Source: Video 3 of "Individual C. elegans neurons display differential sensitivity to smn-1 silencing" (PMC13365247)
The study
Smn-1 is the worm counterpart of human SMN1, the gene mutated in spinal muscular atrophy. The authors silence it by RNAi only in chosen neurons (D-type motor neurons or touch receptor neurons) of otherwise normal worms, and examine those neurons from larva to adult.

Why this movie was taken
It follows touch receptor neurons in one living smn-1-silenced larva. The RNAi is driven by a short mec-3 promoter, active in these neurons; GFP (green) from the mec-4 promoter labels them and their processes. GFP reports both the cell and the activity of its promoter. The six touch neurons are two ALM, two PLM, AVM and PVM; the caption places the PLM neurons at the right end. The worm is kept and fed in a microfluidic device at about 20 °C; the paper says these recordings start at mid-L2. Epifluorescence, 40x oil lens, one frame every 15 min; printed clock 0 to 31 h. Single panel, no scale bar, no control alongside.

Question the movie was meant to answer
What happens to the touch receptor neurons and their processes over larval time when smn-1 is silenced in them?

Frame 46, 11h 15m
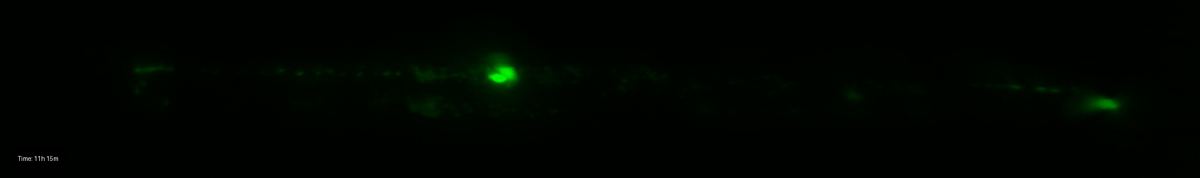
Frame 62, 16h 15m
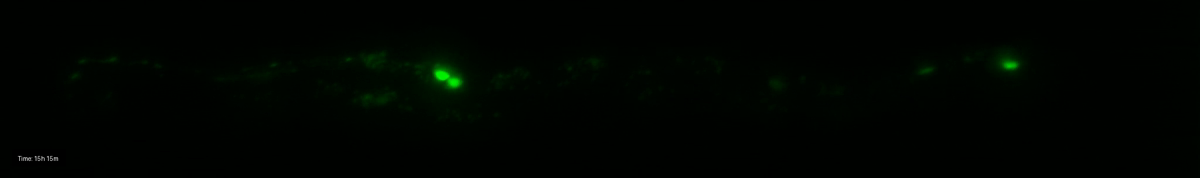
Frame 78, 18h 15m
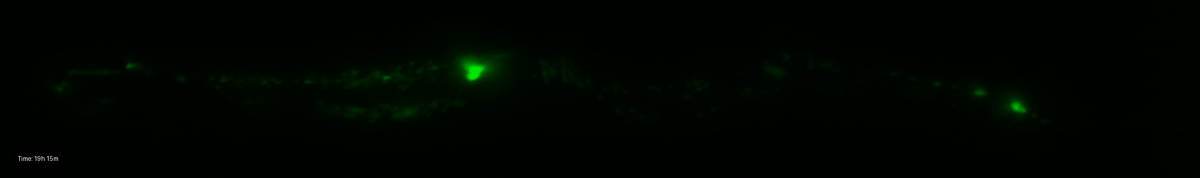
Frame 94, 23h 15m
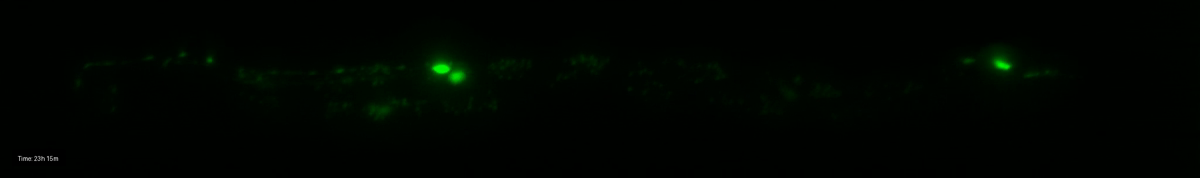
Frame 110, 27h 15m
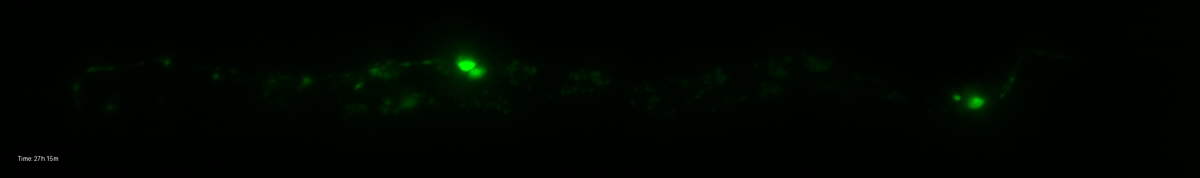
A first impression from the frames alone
Surviving PLM process empties in order from far end toward the cell, stopping at one persistent bead. Seen: the process is nearly continuous at 9h 15m to 9h 30m, a row of beads at 10h 00m to 11h 30m, mainly one distant swelling from 12h 15m, then a few beads near the soma at 19h 15m. From 20h 30m only one bead remains, and it keeps its place through bends to 31h 00m while the soma stays bright. Known: dying-back loss proceeds toward the soma, whereas a cut axon can leave a long-lived distal piece. Inference: a dying-back or retraction process halts at a fixed site close to the cell, which may be a local microtubule barrier or attachment point. Stopping for over 10 hours, rather than going on to soma death, is the unexplained part.

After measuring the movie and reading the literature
Touch-neuron fibre shrinks to stub, tail fibre lengthens
In one smn-1-silenced larva that did not grow during filming, the forward fibre of one tail touch neuron beaded and then dimmed to a single bead beside a bright cell, while a fibre behind the cell became visible and lengthened.

First, what could not be tested. This is one cell in one larva, with no membrane marker, no unsilenced touch-neuron movie, and filming that ends at 31 h. Cause, mechanism and a permanent stop are therefore untested.

After one tail touch neuron disappears at about 8 h, the remaining PLM carries a short forward process. I straightened it from the soma outward and compared it with offset paths. The first reader's endpoints hold. Signal 100-150 px out passes the null in 15 of 16 frames at 8-12 h, then 1 of 19. Signal at 60-100 px passes in 35 of 35 sharp frames up to 17.5 h, then in 0 of 40 after 20 h. One bead remains in 40 of 40 frames tested, beside a soma that brightens. Bleaching and rescaling are excluded.

The details are looser. The middle thins before a distal swelling does. Faint far signal returns at 18-20 h, but only 2 of 5 frames pass my rule and nearer signal does not return, so I do not build on it. The bead is not a fixed barrier: a peak near that place is seen from 8 h, and it creeps inward from about 40 to 29 px.

Two things were missed. A posterior process, undetected in 35 of 35 frames before, appears gradually at 19.25-20.25 h and is present in 40 of 40 frames after; its far part appears only at 27-28 h. And the larva does not grow: ALM-PLM distance falls from 599 to 519 px, while the device paper reports normal completion of larval stages. Arrest or stress is a serious confound, although the paper also finds short PLM neurites in its silenced population.

The paper already reports progressive PLM shortening and cites this movie. It does not describe this cell's sequence, bead or posterior process. Fig 3K shows a longer posterior process in another animal, but in a different order, and Fig 3J and L do not match; a short posterior process is normal anatomy. The nearest outside case, mec-4d, beads and then truncates from the far end; mbl-1, klp-7, tubulin and ptrn-1 work links microtubules to these processes.

Verdict: a real loss of signal, broadly far part first, with the ordered march and fixed stop overstated; an ordinary kind of neurite degeneration in one non-growing larva. Anterior loss with posterior lengthening is a lead (about 12%), to be tested in growing silenced and unsilenced siblings. Ownership of the process before 8 h is uncertain.

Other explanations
1. Sick, arrested or underfed larva, or imaging stress, rather than smn-1 alone (about 35%, can coexist). For: ALM-PLM arc 599 to 519 px; rising gut-granule signal; all animals tested in this device design reached L4 or adulthood, and long exposure can delay or arrest development. Against: short PLM neurites are also reported in the paper's silenced population at each stage; ALM process and GFP persist.
2. The process belonged to the PLM lost at about 8 h and is an orphan fragment being cleared (about 15%). For: the two tail cells overlap until frame 32, so ownership is not secure. Against: it joins or nearly joins the survivor at frames 36-39.
3. GFP leaves but the membrane stays (about 30% for part of the length). For: faint distal signal comes back at 18-20 h. Against: soma GFP is rising. Cannot be separated here.
4. Focus, rotation or motion blur (about 10% for the main trend). Blurred frames exist (60, 67, 70, 72, 73, 76, 79, 81), but the tests excluding them in frames 50-80 hold, and the change lasts over 40 frames.
5. The posterior process was always there, unseen through focus or low GFP (about 40%). For: PLM normally has one (Fig S6) and soma peak about doubles. Against: 0 of 35 frames before versus 40 of 40 after, and two separate steps.

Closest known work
NEAREST: PMC13365247 (source, opened): same strain and movie; PLM anterior shortening before loss, and swellings, already reported. Left as new: the time course of one cell, the residual bead, and posterior lengthening around the anterior loss.
PMC3531479 (opened by passages): mec-4d AVM axons bead, truncate from the most distal end, then vanish. Same bead-then-truncate order. Differs: other cell and trigger, scored in populations. There, dauer and dietary restriction protect axons, which speaks against arrest as sufficient cause.
PMC10470942 (opened by passages): mbl-1 acts cell-autonomously for PLM anterior length; klp-7 loss overextends the PLM posterior process. Same: RNA-binding protein and microtubule link. Differs: fixed genotypes, not degeneration.
PMC11216746 (opened by passages): tubulin-site mutants alter PLM anterior and posterior lengths; no time-lapse of one cell losing one and gaining the other in the passages read.
PMC3930908 (opened by passages): ptrn-1 neurons overextend neurites while retracting synaptic branches. Differs: the anterior neurite overextends.
PMC12867548 (search result only, not opened): spas-1 and long-term touch axon maintenance.
PMC8327290 (opened by passages): device paper; animals grow and moult on chip.

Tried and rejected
First kymograph run failed on array size, redone. Before frame 33 the PLM cells overlap or are cut off by the frame edge, so no kymograph there. My earlier claim of a strong 'refilling' is withdrawn: it fails the 2.5x-null rule in 3 of 5 frames and is absent at 60-100 px. The posterior onset is gradual over about an hour, not sudden. Apparent 90 px anterior extents at frames 114-122 rejected as granules: 0 of 14 frames pass the null. Bleaching rejected, rescaling rejected by constant soma area, posture rejected for the shrinkage by arc length. Body-width estimates in a check discarded as halo-driven.

